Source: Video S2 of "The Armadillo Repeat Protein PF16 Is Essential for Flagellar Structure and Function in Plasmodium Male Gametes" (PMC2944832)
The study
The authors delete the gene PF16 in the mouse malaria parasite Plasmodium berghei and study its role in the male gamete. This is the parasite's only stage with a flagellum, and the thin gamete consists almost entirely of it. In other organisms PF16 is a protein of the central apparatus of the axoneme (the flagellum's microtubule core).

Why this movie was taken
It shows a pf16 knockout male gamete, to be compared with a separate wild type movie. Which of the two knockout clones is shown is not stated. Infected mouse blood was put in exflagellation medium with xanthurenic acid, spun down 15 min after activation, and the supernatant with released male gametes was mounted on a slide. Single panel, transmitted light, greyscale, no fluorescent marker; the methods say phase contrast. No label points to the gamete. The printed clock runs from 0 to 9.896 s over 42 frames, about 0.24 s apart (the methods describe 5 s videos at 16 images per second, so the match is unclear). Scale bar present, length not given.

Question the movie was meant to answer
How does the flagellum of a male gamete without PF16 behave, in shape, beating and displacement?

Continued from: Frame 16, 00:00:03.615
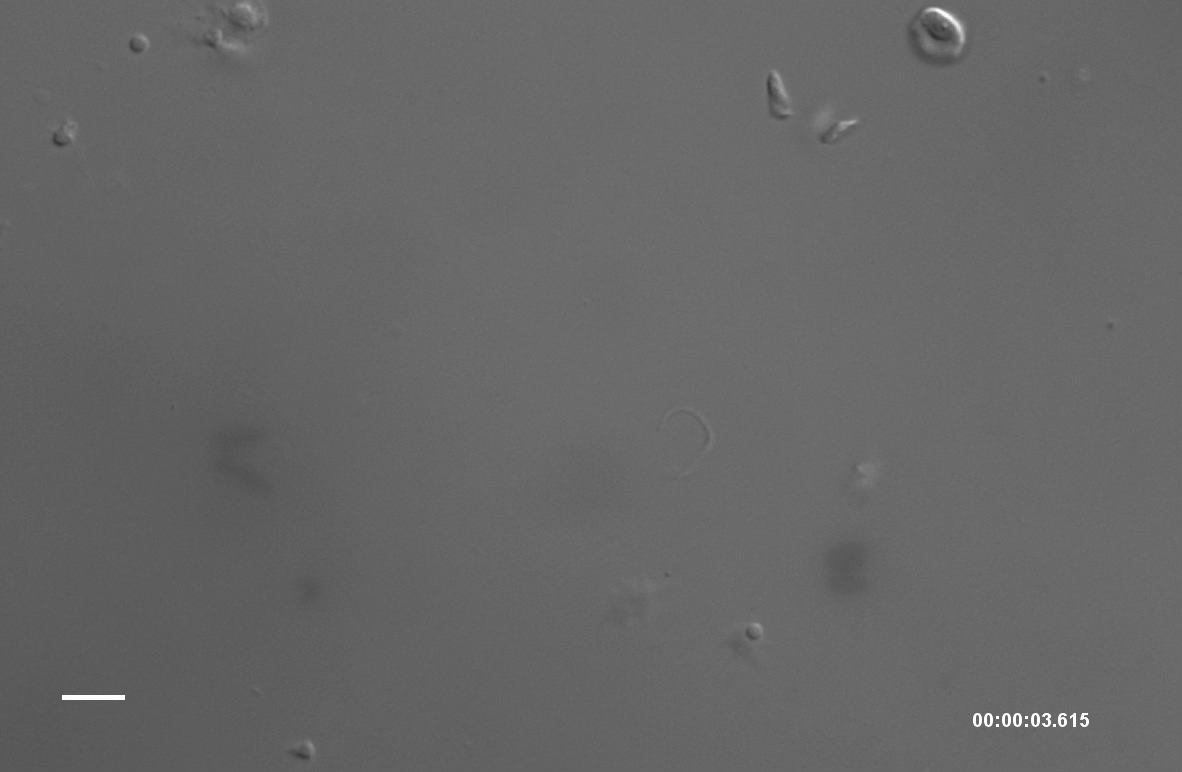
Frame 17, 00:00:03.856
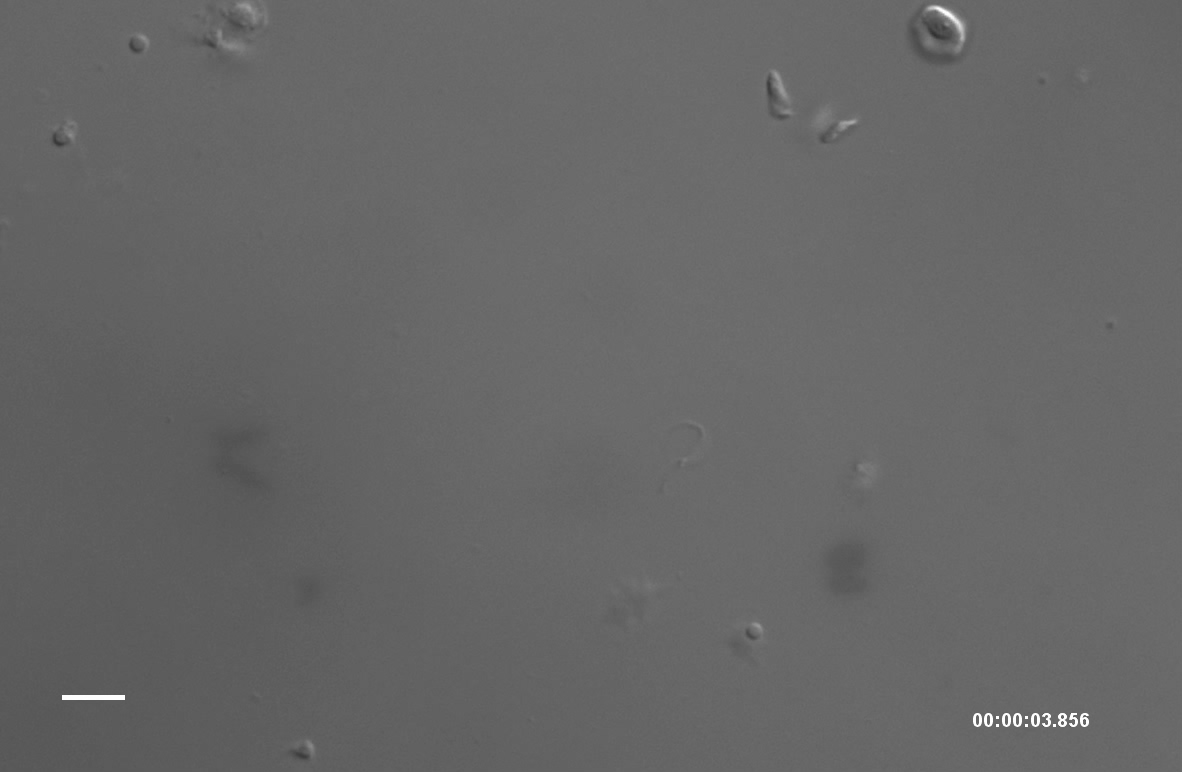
The knockout gamete regains its reverse bend within 0.241 s, so opposite curvature recurs without PF16 rather than being a single relaxation. The flagellum's open C becomes a question mark again: the crown tightens to about two-thirds of its former width, while the lower part stops sweeping inward and turns down and away as a stem. The traceable length stays similar, which favours real bending over rolling of a fixed curve. The small bright spot where the crown meets the stem is probably a stretch of flagellum crossing the focal plane steeply, so a three-dimensional twist may add to the S-shape.

The sequence of S, C, then S suggests that opposing dyneins can still alternate, which weakens my idea that one side had simply regained dominance. The reverse bend reappears just below the crown, roughly where it was at 3.374 s, and these images cannot show whether it travels in between. The crown shifts by about a fifth of the scale bar toward the stem, too little to count as swimming.

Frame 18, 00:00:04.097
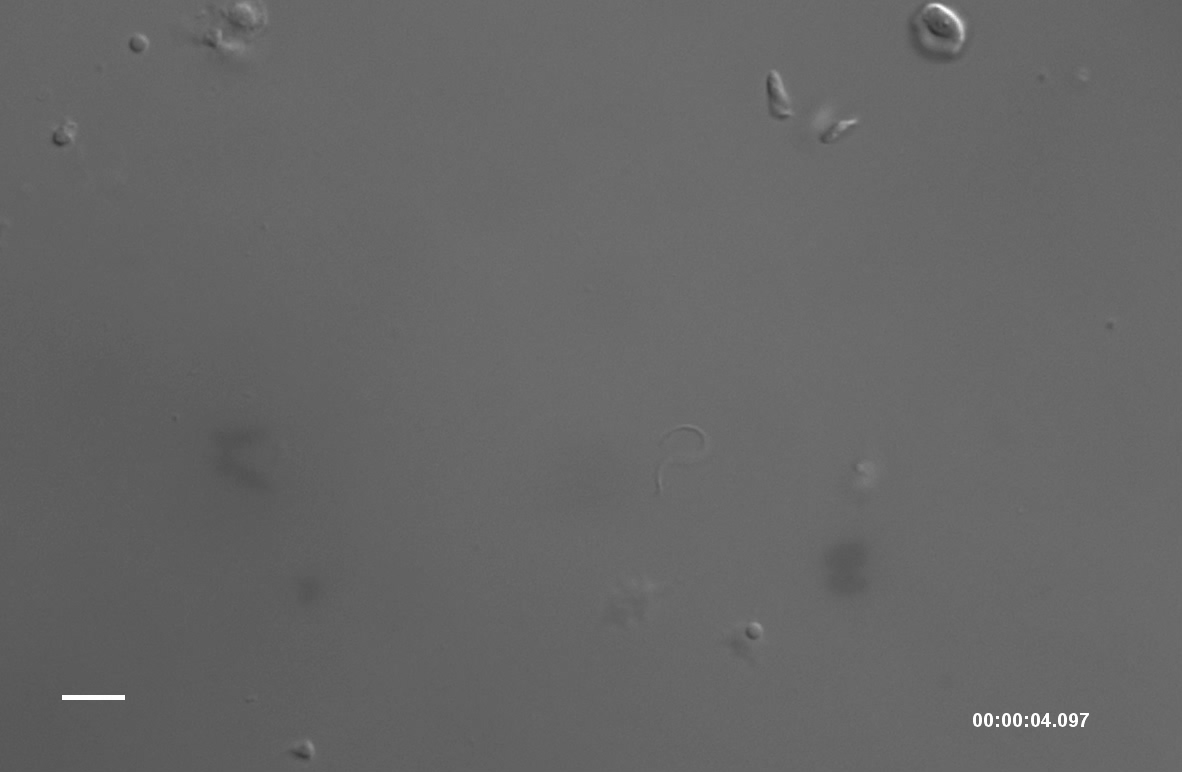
The knockout gamete keeps both opposite bends through this interval and sharpens them, so its axoneme can sustain, at least briefly, the two-way curvature that had vanished by 3.615 s. The crown widens into a nearly closed loop, its free end faintly curling down toward the stem. The stem now leaves the loop at a tight corner and hangs more steeply.

The corner lies about a quarter of the scale bar from the earlier junction, toward the stem tip, and the stem looks slightly shorter. The main bend may therefore be spreading along the flagellum, the first hint of propagation, which qualifies my remark that the reverse bend stays in place. However, the bright spot has gone and more flagellum is in focus, so rolling could produce part of this shift.

The crown and stem tip stay almost where they were. Dyneins without PF16 probably still bend the flagellum, but this reshaping yields no visible propulsion.

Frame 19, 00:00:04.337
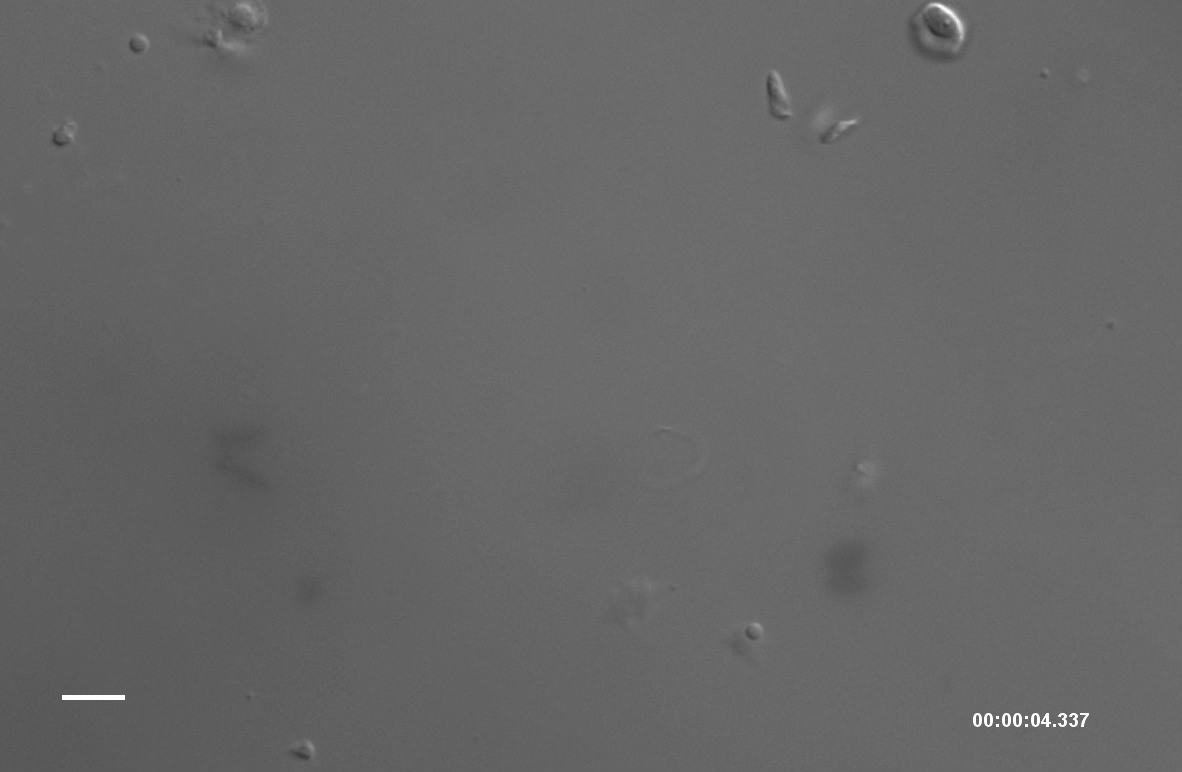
The knockout gamete loses its reverse bend again, and the visible flagellum returns to a single-sided curve within 0.241 s. The tight corner between loop and stem has opened, leaving a broad C whose faint lower end lies close to where the stem tip was. This would fit the main bend continuing to spread toward that tip, as the shifted corner at 4.097 s hinted. The reverse bend could equally have relaxed in place, or part of the stem could be hidden.

The gamete is much fainter while nearby blood cells stay sharp, so most of it has probably tilted or moved out of the focal plane. Only a short stretch at the upper end remains distinct, which makes this shape less certain than the earlier C.

A second return from S to C, about 0.7 s after the first, suggests that dynein activity still alternates without PF16, but sparse sampling prevents reading this as a beat period. The outer side of the curve stays almost in place, so no swimming is evident.

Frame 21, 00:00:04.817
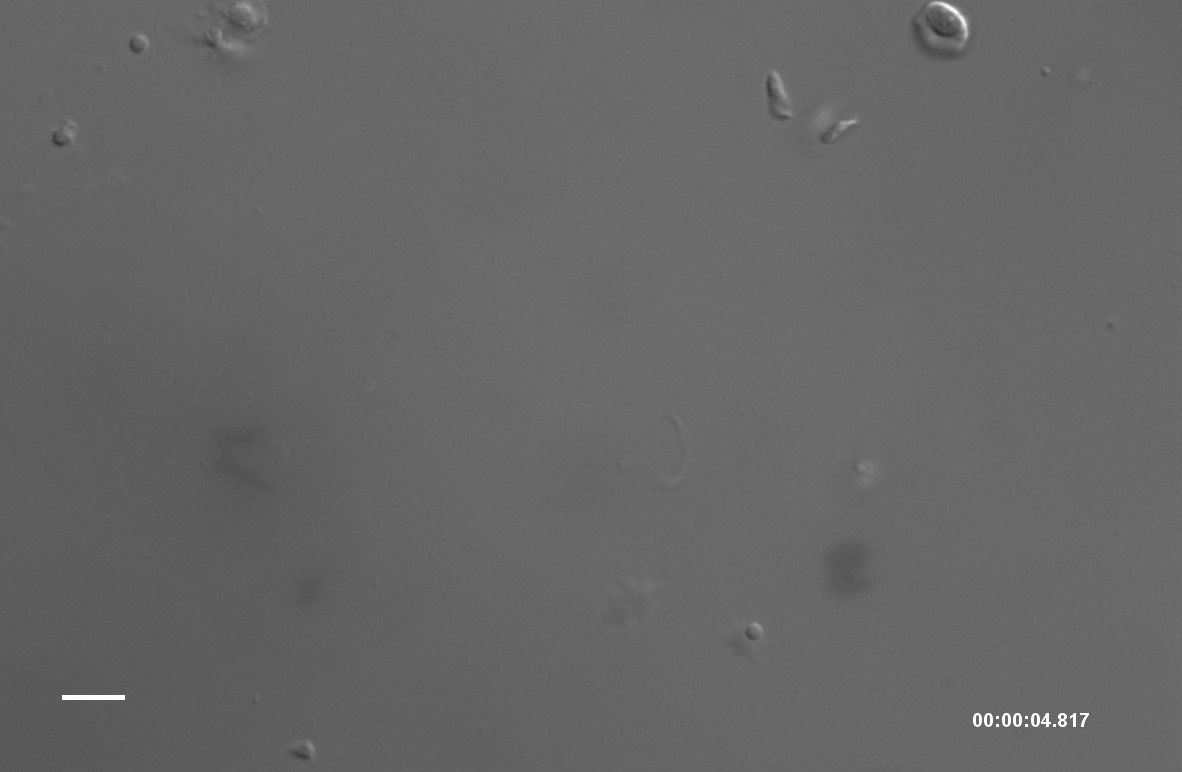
The knockout gamete's main bend now lies nearer the opposite end of the visible flagellum, the best sign so far that a bend may travel along the axoneme without PF16. The broad C first loses its inward hook at the upper end by 4.577 s. By 4.817 s that limb is nearly straight, and the tightest curve sits below it, leading into a faint limb that turns back and up to make a J. This continues the direction suggested by the shifted corner at 4.097 s and favours spread of the bend over relaxation of the reverse bend in place.

The curve keeps the same handedness, so the whole arch could instead have rotated, and the faint lower limb may simply have come into focus. With no landmark on the flagellum, these cannot be separated.

The convex side retreats by about a third of the scale bar, mostly before 4.577 s, a small shift rather than evident swimming.

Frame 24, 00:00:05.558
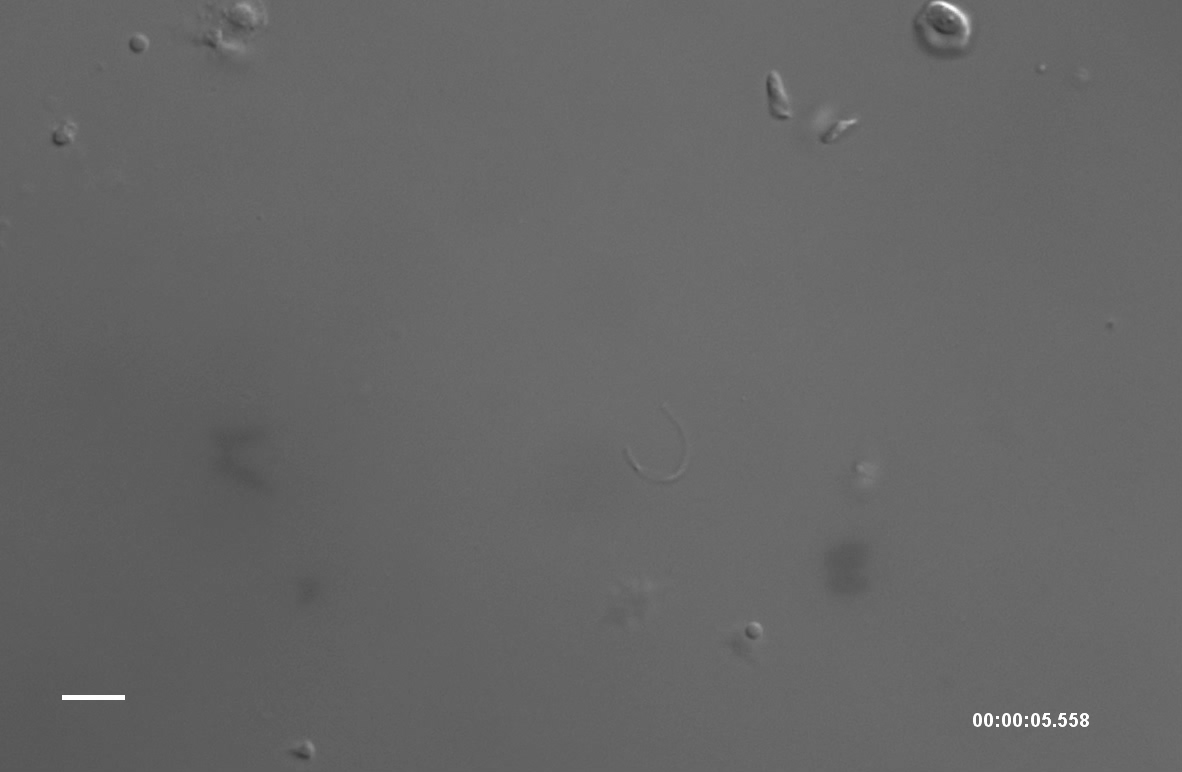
The knockout gamete keeps one bend of the same handedness and then opens it, so the bend that seemed to be travelling does not run off the flagellum's end. By 5.059 s the faint returning limb of the J is distinct, confirming that it is part of the gamete, and it sits closer to the opposite limb. The two limbs hold that spacing until 5.317 s and then separate, widening the mouth of the U by about a quarter by 5.558 s into a smooth arc with curvature spread more evenly.

The curve's lowest part stays almost still throughout, with no reverse bend entering behind it. This weakens my case at 4.817 s for steady propagation: the bend may have moved and then stalled, or the arch may have rotated. Dyneins without PF16 may be relaxing or failing to start the next opposing bend, although elastic recoil could also widen the arc. About a fifth more flagellum is visible by 5.558 s, so its ends may partly have rolled into focus. Both tips swing outward by about a quarter of the scale bar, and the gamete makes no measurable progress.

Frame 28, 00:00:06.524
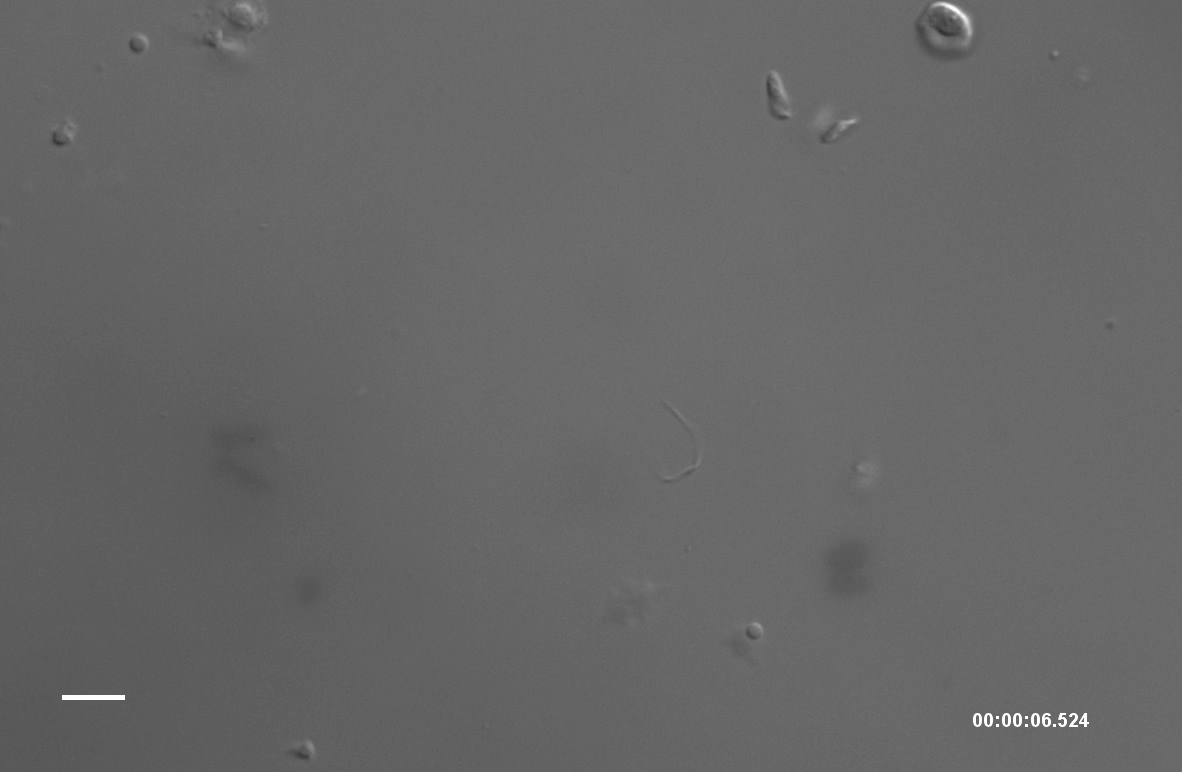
The knockout gamete tightens its bend again and then reopens it, so the widening up to 5.558 s was not simply a passive relaxation to rest. By 5.799 s the U has narrowed by roughly 30%, mainly because the returning limb moves inward. By 6.283 s that limb has swung down and out, leaving a shallower C. The opposite tip hardly moves, which favours local, probably dynein-driven bending over rotation of the whole arch.

By 6.524 s the flagellum has a fairly sharp corner between two straighter limbs, with curvature concentrated there rather than spread evenly. About a fifth of the earlier visible length is missing, and the gamete was faint with a bright dot at its lower end at 6.283 s. The lower limb has therefore probably tilted in depth, which could exaggerate the corner.

No clear reverse bend or travelling wave appears. The convex side shifts by about a fifth of the scale bar, giving little displacement despite continued bending without PF16.

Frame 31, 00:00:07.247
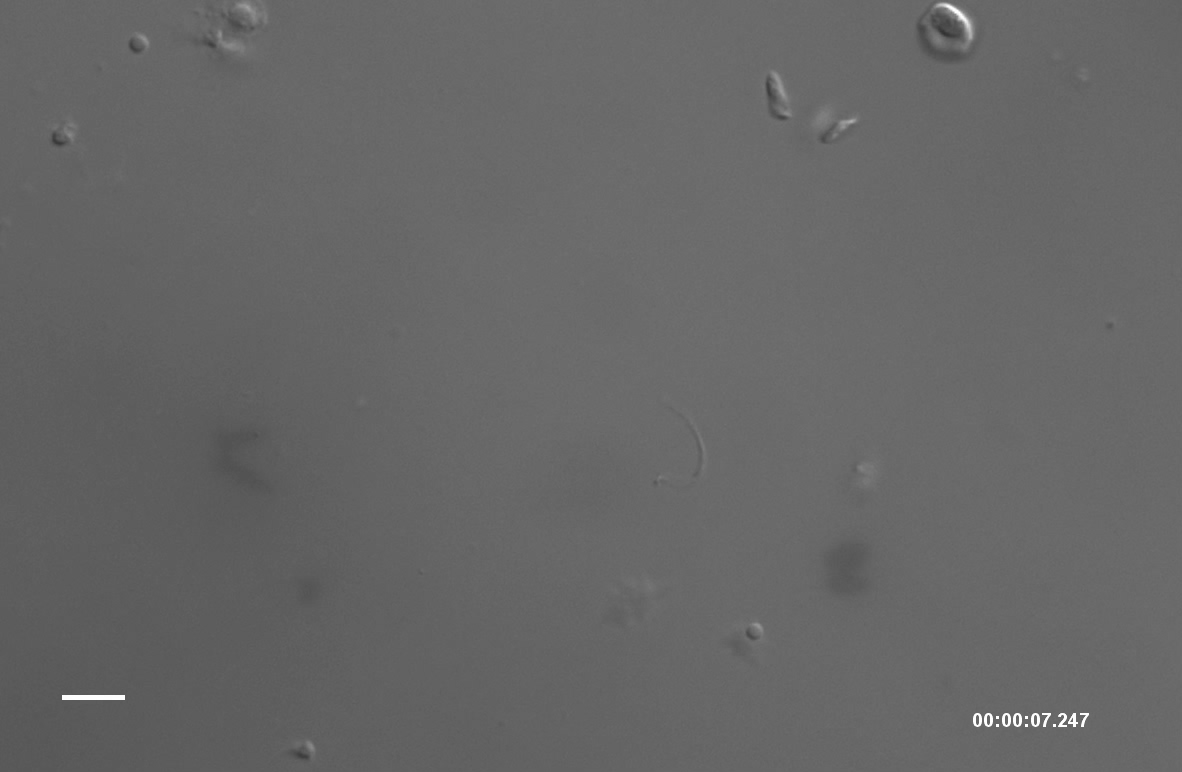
The knockout gamete holds a sharp bend and then spreads it into a smooth arc, so curvature still redistributes along its axoneme without PF16. At 6.765 s the corner is tighter, nearly a right angle, with both limbs in good focus. It is therefore probably a real local bend, less a product of tilt than I suggested at 6.524 s.

By 7.006 s the corner is gone: the longer limb bows smoothly and the strongest curvature lies near the lower tip, which hooks upward. The bend may have travelled toward that tip, as suspected at 4.817 s, or dynein force may have fallen and let the corner relax while the tip curled separately. By 7.247 s the lower limb has faded, with a dot at its tip, probably because it tilts in depth, so the bend's fate cannot be followed.

No reverse bend enters behind it. The convex side advances by only about a tenth of the scale bar and the upper tip barely moves, so there is still no swimming.

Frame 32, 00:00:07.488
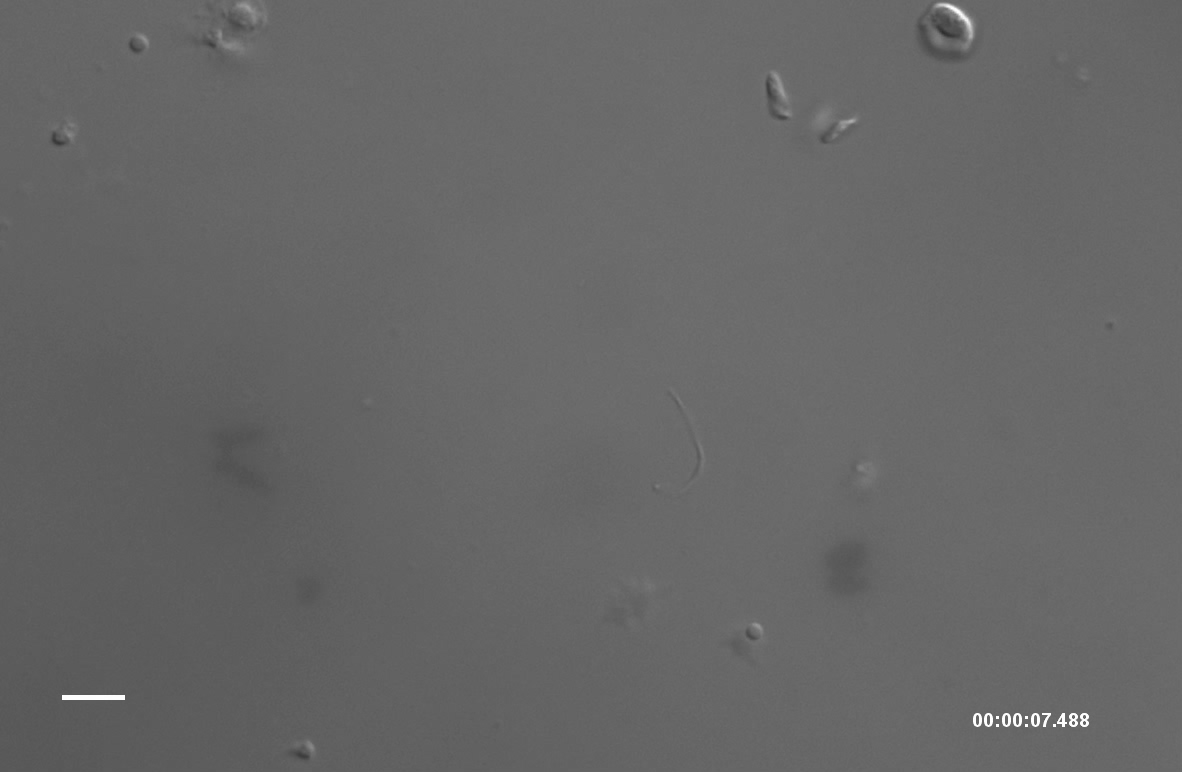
The knockout gamete straightens one half of its flagellum while the other stays curved, so its axoneme still changes curvature locally without PF16. The upper limb, which bowed smoothly at 7.247 s, is nearly straight by 7.488 s, and its tip reaches about a quarter of the scale bar farther out. The bend now lies in the lower half, forming a J much like the one at 4.817 s. The lower limb remains faint but can be followed to the same dot at its tip, which supports tilt in depth as the reason it faded.

Dyneins may have stopped pulling in the upper half, letting it recoil, or the bend may have shifted toward the lower tip. Part of the extension may be a tip that was out of focus, since the visible length grows slightly. No reverse bend follows, and the convex side and lower tip barely move, so straightening again produces no propulsion.

